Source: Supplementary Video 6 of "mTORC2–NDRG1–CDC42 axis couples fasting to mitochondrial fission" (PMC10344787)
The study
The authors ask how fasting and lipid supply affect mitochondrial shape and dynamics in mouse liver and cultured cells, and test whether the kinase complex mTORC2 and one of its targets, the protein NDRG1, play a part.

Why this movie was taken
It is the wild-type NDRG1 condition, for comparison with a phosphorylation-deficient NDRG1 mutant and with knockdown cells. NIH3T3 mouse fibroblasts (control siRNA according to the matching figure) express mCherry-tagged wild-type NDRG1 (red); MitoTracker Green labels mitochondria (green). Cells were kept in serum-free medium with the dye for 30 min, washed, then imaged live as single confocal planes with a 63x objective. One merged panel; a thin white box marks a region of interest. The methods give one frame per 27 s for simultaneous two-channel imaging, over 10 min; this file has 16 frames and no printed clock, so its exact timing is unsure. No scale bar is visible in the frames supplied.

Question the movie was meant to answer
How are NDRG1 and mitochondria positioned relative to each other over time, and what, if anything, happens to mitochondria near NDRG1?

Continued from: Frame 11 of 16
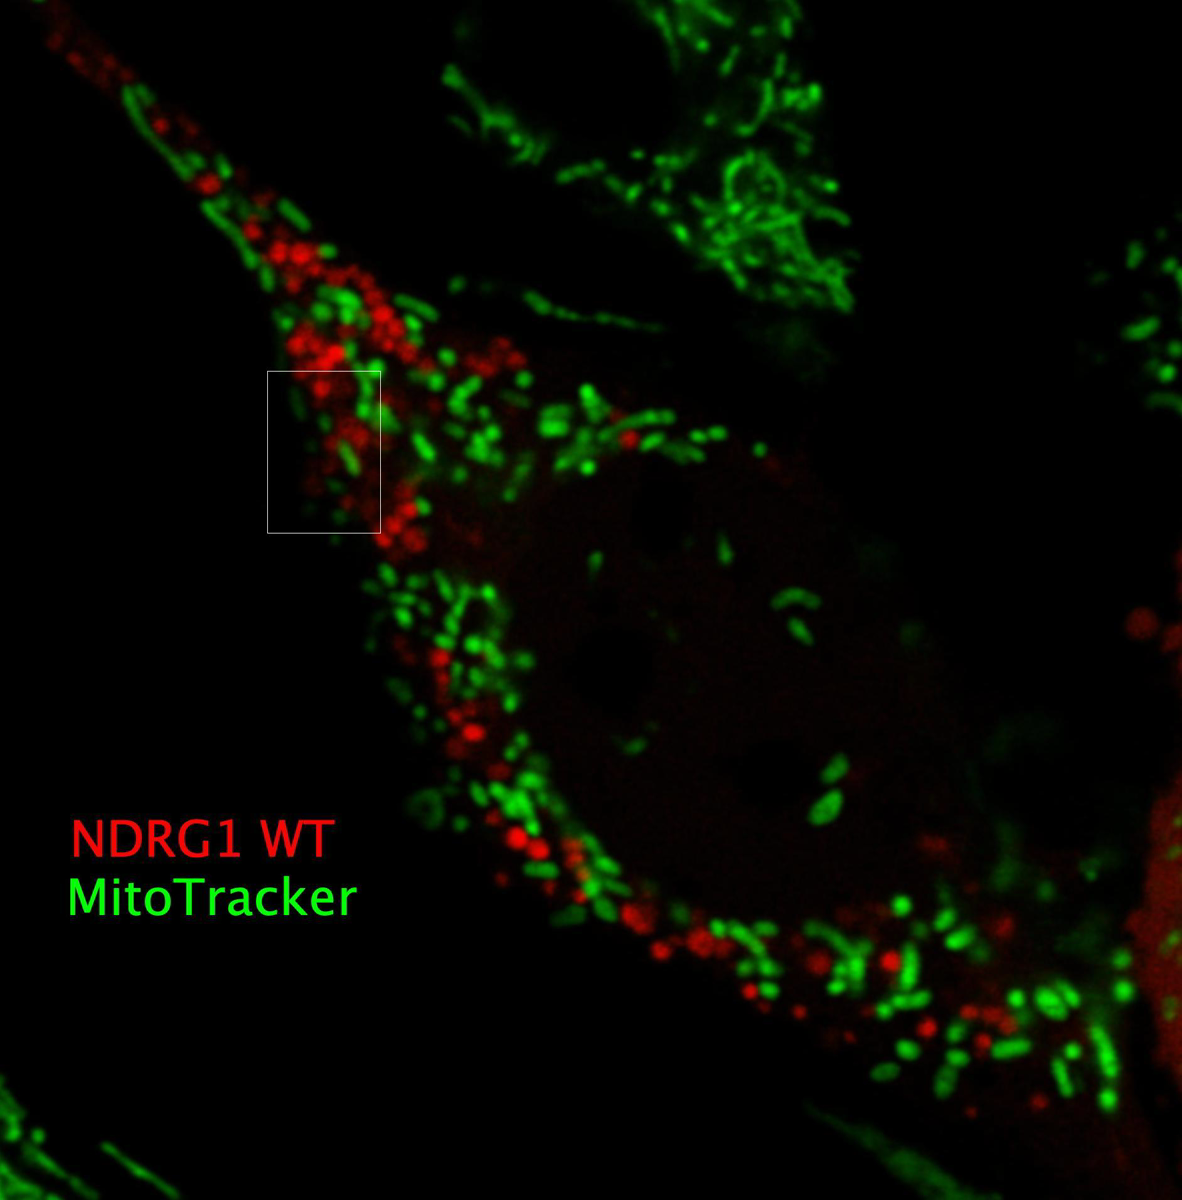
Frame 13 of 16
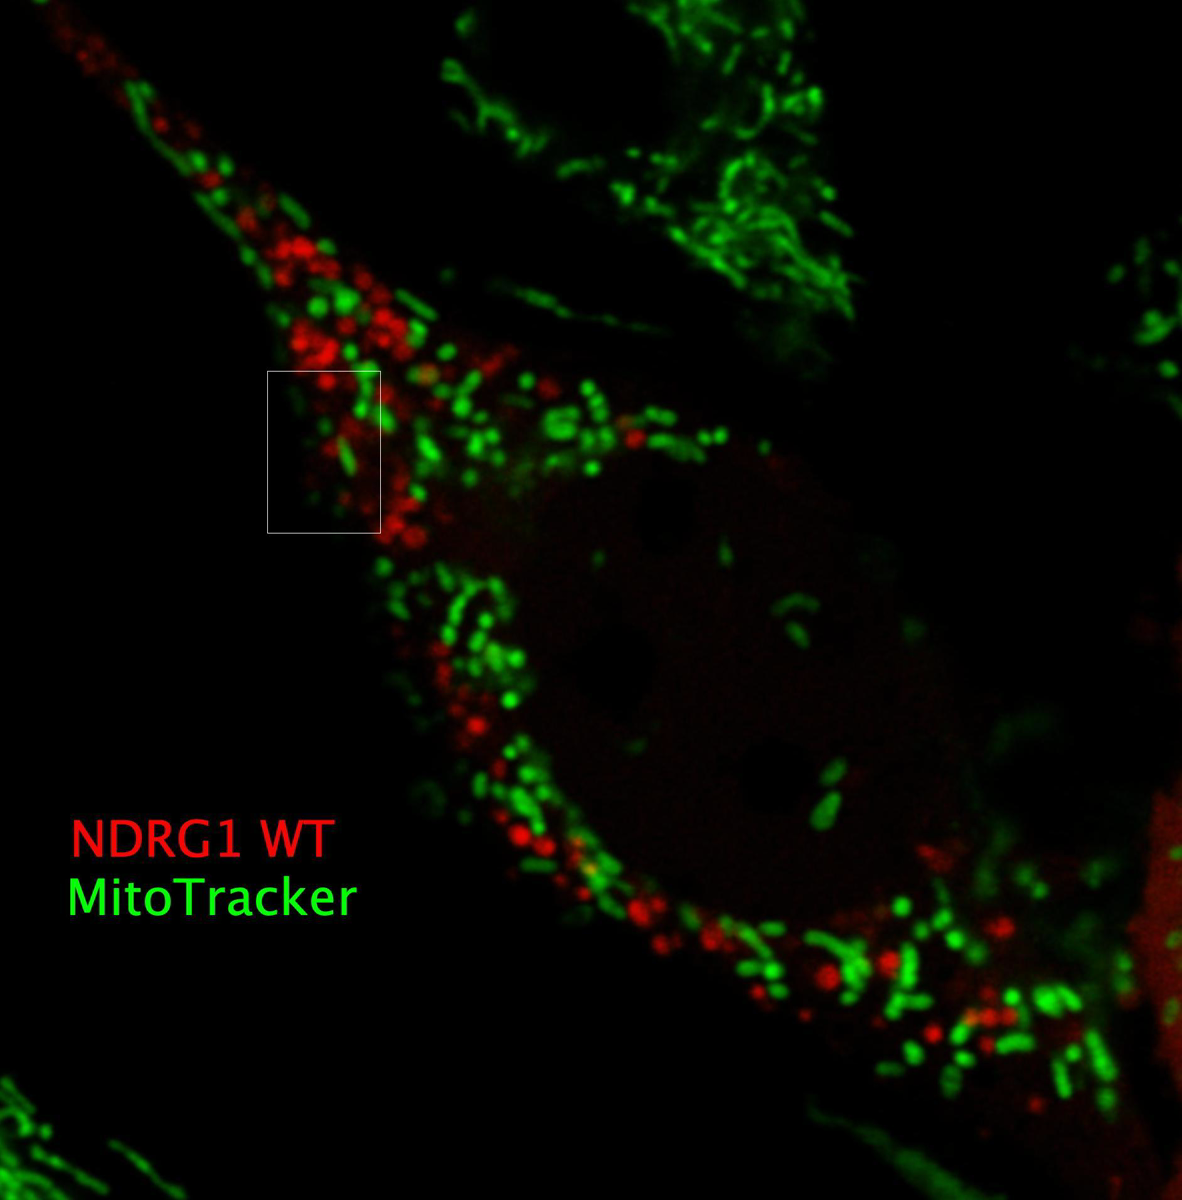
The long mitochondrion above the long-lived NDRG1 punctum thins where it crosses a dimmer NDRG1 compartment. In frame 11 it runs as one body over the upper nuclear edge; through frames 12 and 13 its inner stretch fades to about half while the two-lobed outer part stays bright, leaving a dim patch of mixed mitochondrial and NDRG1 signal joined to the outer body by a faint bridge. After the boxed split, this is the second narrowing seen beside NDRG1, and division at a contact site could produce it. The two parts joined only a few frames ago, however, so undocking, sliding or the inner stretch leaving focus is as plausible.

Lower on the nuclear edge, mixed signal also strengthens where NDRG1 puncta sit among mitochondria, without a visible split. In the boxed region, the oblique mitochondrion stays whole beside NDRG1.

At the earlier far-end break, the compact upper body stays bright and apart from the lower rod, so the separation lasts, while a small sphere at the rod's lower end fades. Over the nucleus, the paired rods remain apart.

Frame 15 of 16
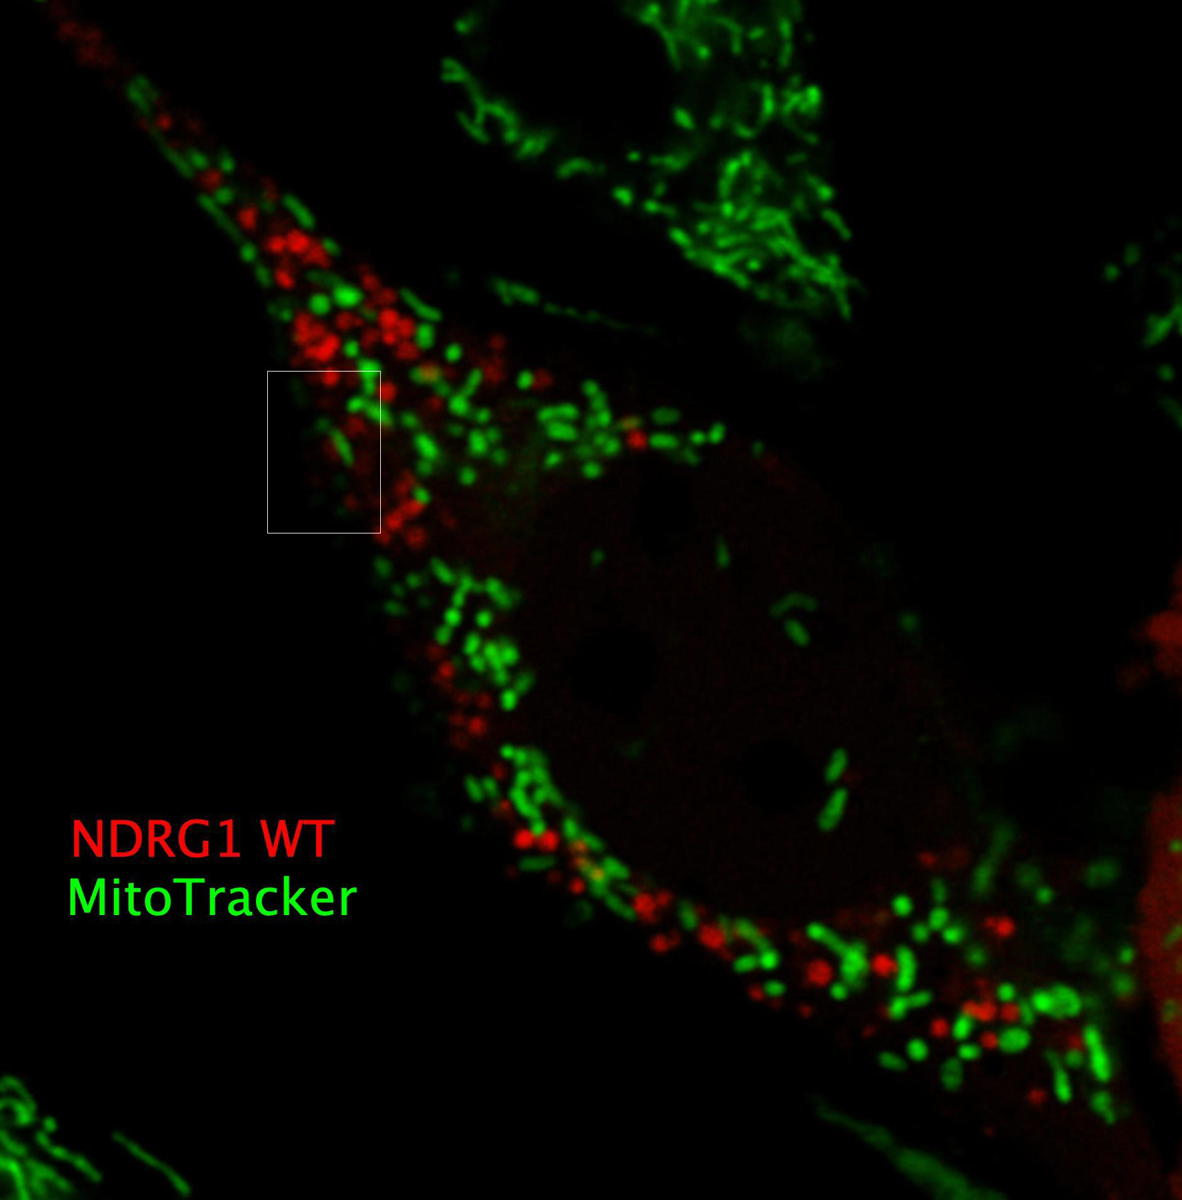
The faint bridge above the long-lived NDRG1 punctum disappears, leaving the mixed mitochondrial and NDRG1 patch and the outer body as separate objects by frame 15. Thinning and then loss of the bridge beside NDRG1 fits fission at a contact, but the outer body also dims and briefly looks round in frame 14, so it is probably tilting or leaving the plane, and it had docked only minutes earlier. The lower rod running outward from the same punctum shows a gap between its bright inner and dim outer parts; these parts could already be told apart earlier, so this is not a clear new break.

Toward the far end of the lower nuclear edge, a short rod touching an NDRG1 punctum becomes a rounder body, probably by tilting end-on or swelling. The mixed signal in the nearby NDRG1 row fades, so such overlap can be transient. A rod pressed against another bright NDRG1 punctum stays whole, as does the oblique mitochondrion in the boxed region. Over the nucleus, the paired rods remain separate, with faint NDRG1 still beside their gap.

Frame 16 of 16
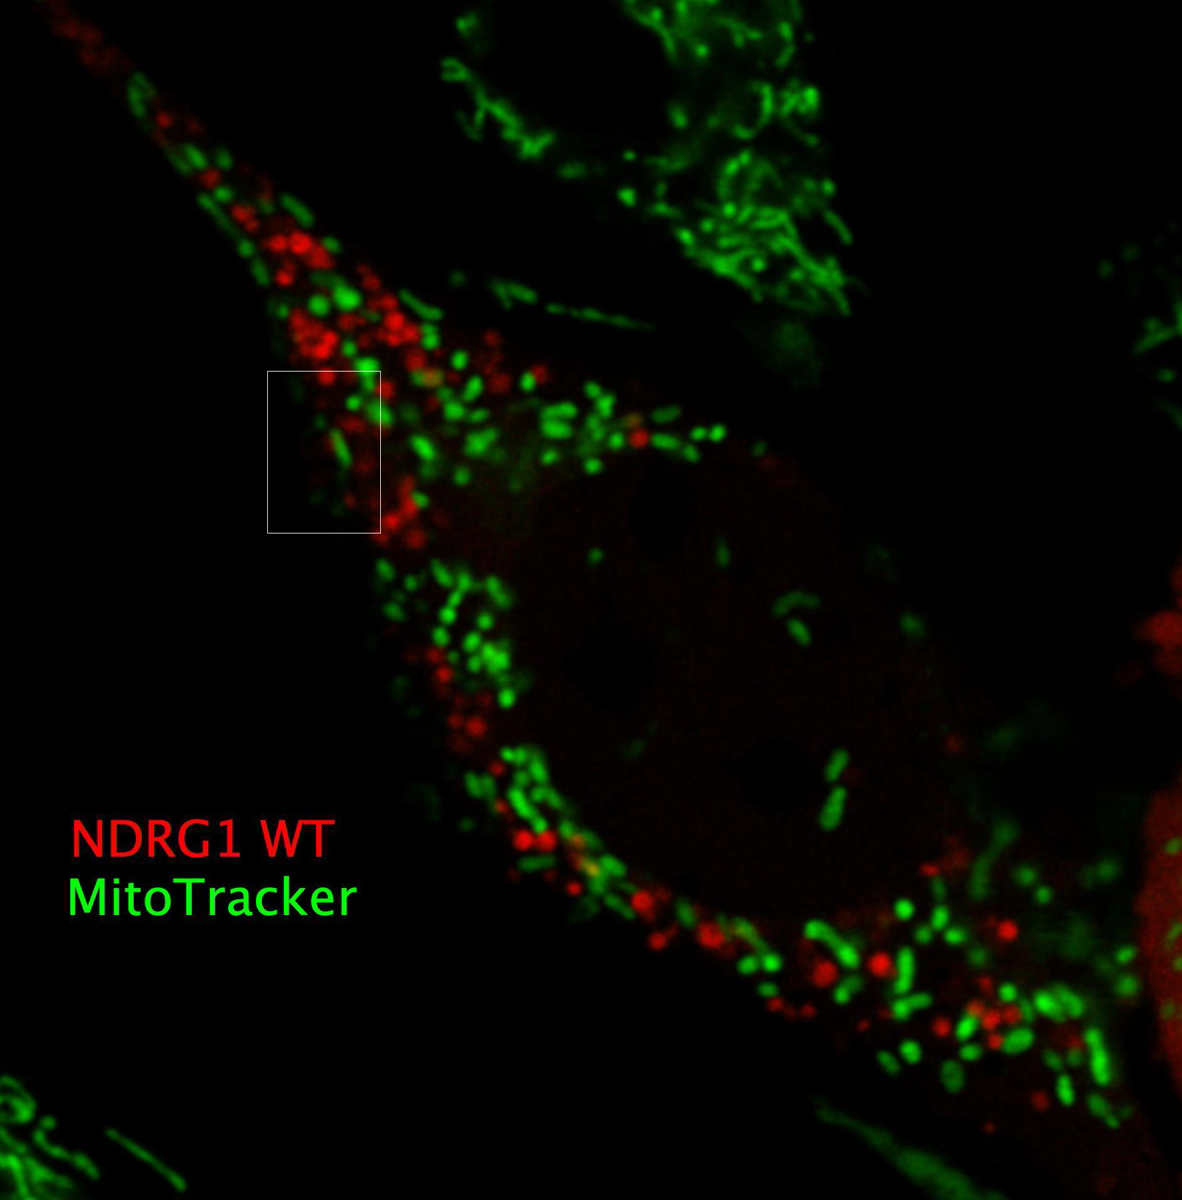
NDRG1 compartments and mitochondria end the movie still in close, mobile association. The long-lived NDRG1 punctum on the upper nuclear edge keeps its place at the near end of its rod. The two parts of that rod now lie end to end and the outer one brightens, so their gap probably reflected sliding or a shift in focus. Above the punctum, the mixed patch and the outer body remain apart.

Toward the far end of the lower nuclear edge, a rod with a tapering upper end now looks like a small sphere above a shorter rod. An NDRG1 punctum lies near the lower piece rather than at the gap, and with one frame of separation, tilting could explain it as well as division.

The oblique mitochondrion in the boxed region and the paired rods over the nucleus are unchanged. Overall, this cell shows durable NDRG1–mitochondrion proximity and one strong candidate fission at an NDRG1 contact: the bent boxed mitochondrion, which narrowed in stages and then came apart early in the movie. Many other mitochondria stayed beside NDRG1 without dividing, and some separations lacked NDRG1. Whether NDRG1 promotes fission must come from counting events against the mutant and knockdown cells.

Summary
Mitochondria in this fibroblast move, bend, join and part while mCherry-NDRG1 stays mainly on round compartments, probably endosomes, packed between and beside them. At 27 s per frame the movie covers about 7 min, or 10 min if the stated duration holds. Frame 1 shows short rods and spheres around the nucleus, and longer mitochondria in the process. The main event is in the boxed region: one bent mitochondrion, continuous in frames 1–2, narrows at its bend beside NDRG1 and is in two pieces by frame 6, about 2.3 min in. Its oblique piece meets a small sphere by frames 4–6 (1.4–2.3 min), narrows there and is apart again by frame 11 (4.5 min), without NDRG1 at that gap. One NDRG1 punctum holds its place on the upper nuclear edge from frame 1 to 16; above it, two mitochondria join at frame 8 (3.2 min) and part again at frames 13–15 (5.4–6.3 min) beside a dimmer NDRG1 compartment. The overlap with a ring-like NDRG1 compartment shrinks by frame 9 and returns by frames 12–16. Other possible breaks at frames 9 and 11 lack visible NDRG1. In other work, DRP1 constricts and can sever mitochondrial membranes (PMC6286342), and lysosome contacts can mark division sites (PMC6176412); this movie labels neither DRP1 nor ER, and cannot show mTORC2 activity.

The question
The movie shows clearly that wild-type NDRG1 sits next to mitochondria, mostly without coating them: only about 4–7% of NDRG1-positive area overlaps mitochondrial signal in this plane. Some associations last, the upper nuclear-edge punctum being the best example. It also shows one strong candidate for division at an NDRG1 contact. In the boxed region, signal at the bend falls from about 95% of the weaker arm (frame 1) to 60% (frame 3), 25% (frame 5) and 5% (frame 6), with NDRG1 beside the narrowing point, and the pieces then stay apart. One optical plane cannot fully exclude tilting. NDRG1 proximity is not sufficient, since many mitochondria beside it stay whole, including the oblique piece, and its necessity is untested, since other separations lacked it. In the companion movie of the phosphorylation-deficient mutant, a boxed rod touching NDRG1 stays whole for all 16 frames; that is one cell, and event counts across conditions are needed before calling NDRG1 the cause.

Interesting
1. A dim NDRG1 compartment above the long-lived punctum carries mixed mitochondrial signal in frames 13 and 16, as does a patch nearer the base of the process. These could be tight contacts, mitochondrial material inside lysosomes, or stacking in depth. Confidence that they are more than stacking is low. LAMP1 labelling with a mitophagy reporter and fast z-stacks would separate these.

2. The outermost mitochondria in the process shift toward the cell body by about three mitochondrial widths between frames 1 and 16, and NDRG1 signal near the tip falls to about a quarter while NDRG1 in the whole field barely changes. The long mitochondrion dims with them and looks broken only in frames 15–16. The process may be retracting or lifting out of the plane. Inward displacement is fairly certain; division there is not supported. A membrane marker and volume imaging would help.

3. Mitochondria within the nuclear outline barely travel, and one pair stays beside faint NDRG1. They may lie in nuclear-envelope grooves that confine them. Confidence is moderate that they are confined, low that grooves are the cause. Lamin labelling with z-stacks would test it.

